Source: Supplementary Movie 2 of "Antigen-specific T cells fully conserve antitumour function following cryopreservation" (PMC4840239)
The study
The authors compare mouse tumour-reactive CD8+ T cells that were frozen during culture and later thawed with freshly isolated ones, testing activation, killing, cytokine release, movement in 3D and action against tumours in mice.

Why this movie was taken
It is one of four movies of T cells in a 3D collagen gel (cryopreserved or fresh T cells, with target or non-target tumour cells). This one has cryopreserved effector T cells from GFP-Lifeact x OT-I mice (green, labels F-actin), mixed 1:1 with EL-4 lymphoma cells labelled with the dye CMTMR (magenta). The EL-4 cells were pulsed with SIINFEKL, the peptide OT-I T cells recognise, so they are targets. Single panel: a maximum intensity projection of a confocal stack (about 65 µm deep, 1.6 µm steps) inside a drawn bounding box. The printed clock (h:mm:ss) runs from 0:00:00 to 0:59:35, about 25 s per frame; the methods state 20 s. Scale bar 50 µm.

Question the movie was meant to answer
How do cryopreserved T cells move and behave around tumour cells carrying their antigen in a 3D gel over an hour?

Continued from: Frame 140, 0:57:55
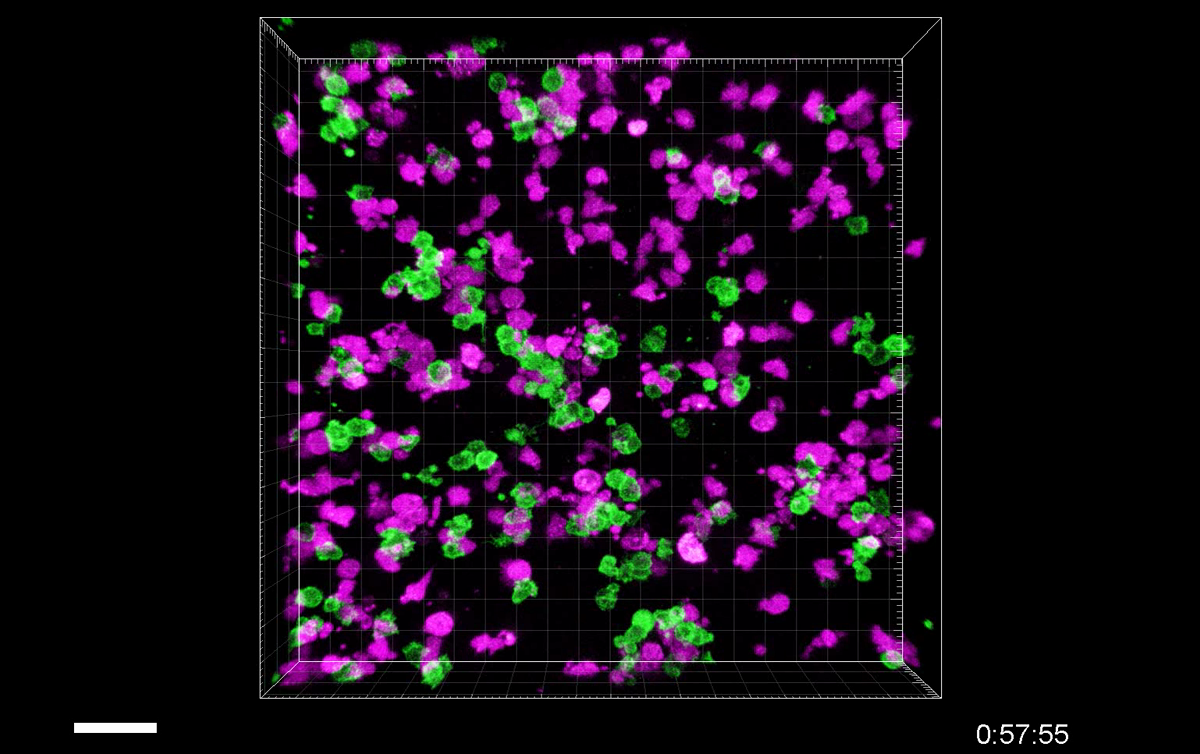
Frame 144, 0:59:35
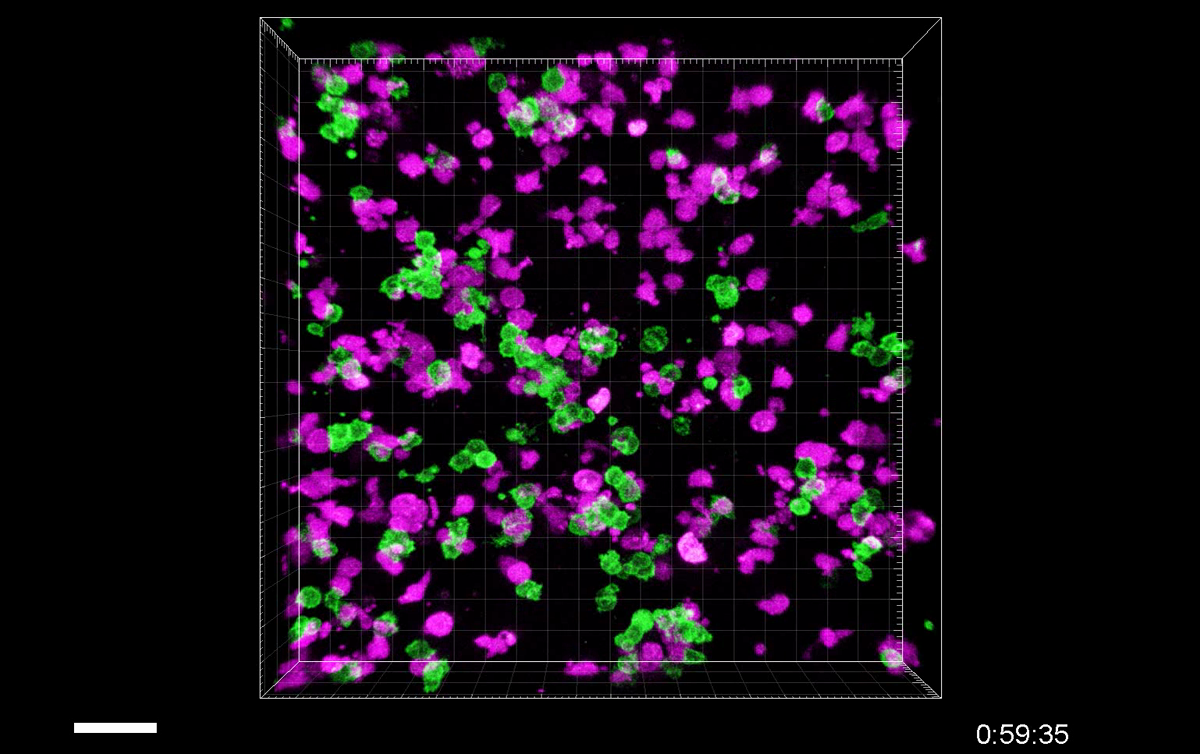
The thawed T cells end the hour as they spent most of it: holding targets, remodelling contacts and occasionally crawling. Near the right edge, a T cell with no target against it stays compact until 0:58:20, elongates by 0:58:45 and ends roughly 8 to 10 µm away. Such fast repolarisation suggests actin can still rapidly build a new front. Near the top centre, another T cell's Lifeact cortex forms a ring over EL-4 signal by 0:59:10 that is clearer at the end, while the upper-right ring persists and the crescent beside it comes to overlap its target more fully. These fit spreading, with the same depth caveat.

The CMTMR-labelled lobes beside the central cluster remain without clear further breakup, so killing is still only probable there. Over the hour, the cells combine local arrest, contact exchange and intermittent migration, as expected of working effectors. Attributing the arrest to antigen needs the non-target movie, and equivalence to fresh cells needs theirs.

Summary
Effector OT-I T cells crawl by actin flow until their receptors recognise SIINFEKL on H-2Kb; in other work, LFA-1 then holds the target while actin forms a synapse and granules are released. Here many thawed T cells already sat in groups against EL-4 cells at 0:00:00, and most stayed within their neighbourhoods for the hour. Within groups they kept remodelling: they exchanged contacts (0:03:20 to 0:12:55), spread over targets and formed ring-like Lifeact cortices. Holds ranged from a few minutes to about 24, the longest from about 0:22:30 to 0:47 without visible damage to its target. One T cell left its group at about 0:24:35, crossed to other EL-4 cells by 0:27:05 and ringed one by 0:39:10. Another moved about 20 µm by 0:30:00, rounded up without a target, and crawled again after 0:58:20. EL-4 cells beside T cells became lobed near the central cluster from about 0:08:45, and one mass shed separate bodies by 0:46:40 and 0:48:20, suggesting apoptotic fragmentation. Many EL-4 cells kept moving, so targets were not passive.

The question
Largely answered for behaviour. Thawed T cells stay local, cluster with antigen-bearing targets, keep some contacts while exchanging others, and crawl intermittently. The frames at 0:00:00, 0:12:55, 0:30:00, 0:45:00 and 0:59:35 show lasting groups with changing internal arrangements; 0:26:40 to 0:30:00 shows free crawling at about 6 µm per minute. The companion movies support antigen as the cause: over 200 s the T-cell pattern keeps a correlation of about 0.86 here but 0.43 for thawed cells among non-target EL-4 cells, while the EL-4 patterns change equally (0.79 and 0.77). Fresh cells shift the same way (0.72 with targets, 0.48 without), so thawed cells arrest at least as firmly; but these are single movies from gels of differing cell density. Killing is probable, from the bodies shed at 0:46:40 to 0:49:10 and the lobes at 0:53:45, but projection mixes depths, lobes also form on an EL-4 cell without a visible T cell, and no marker reports death or granule release. Replicate gels, tracks in three dimensions and a death dye would settle it.

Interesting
First, a T-cell group near the right edge persists all hour with few EL-4 cells against it, although one or two lie within it from about 0:12:55 to 0:33:45. It may reflect LFA-1/ICAM-1 adhesion between T cells, or peptide picked up from EL-4 cells and presented by T cells. Persistence is clear; cause is a guess. Block LFA-1, or use T cells lacking H-2Kb.

Second, several bright or rounded EL-4 cells barely move from 0:00:00 to 0:59:35 while others shift and change shape, even though some have no T cell beside them. They may be dead, dividing or trapped in collagen. Immobility is fairly certain, viability unknown. Add a membrane-impermeant DNA dye and image EL-4 cells alone.

Third, a thin Lifeact-labelled strand beside the central cluster is drawn out between two separating T cells at about 0:20:00 and still hangs from the upper one at 0:59:35, long after the lower one moved off. It could be a tether or a retraction fibre. I am fairly sure it is cellular, not of its function. Image membrane label at higher resolution, then sever it by laser.

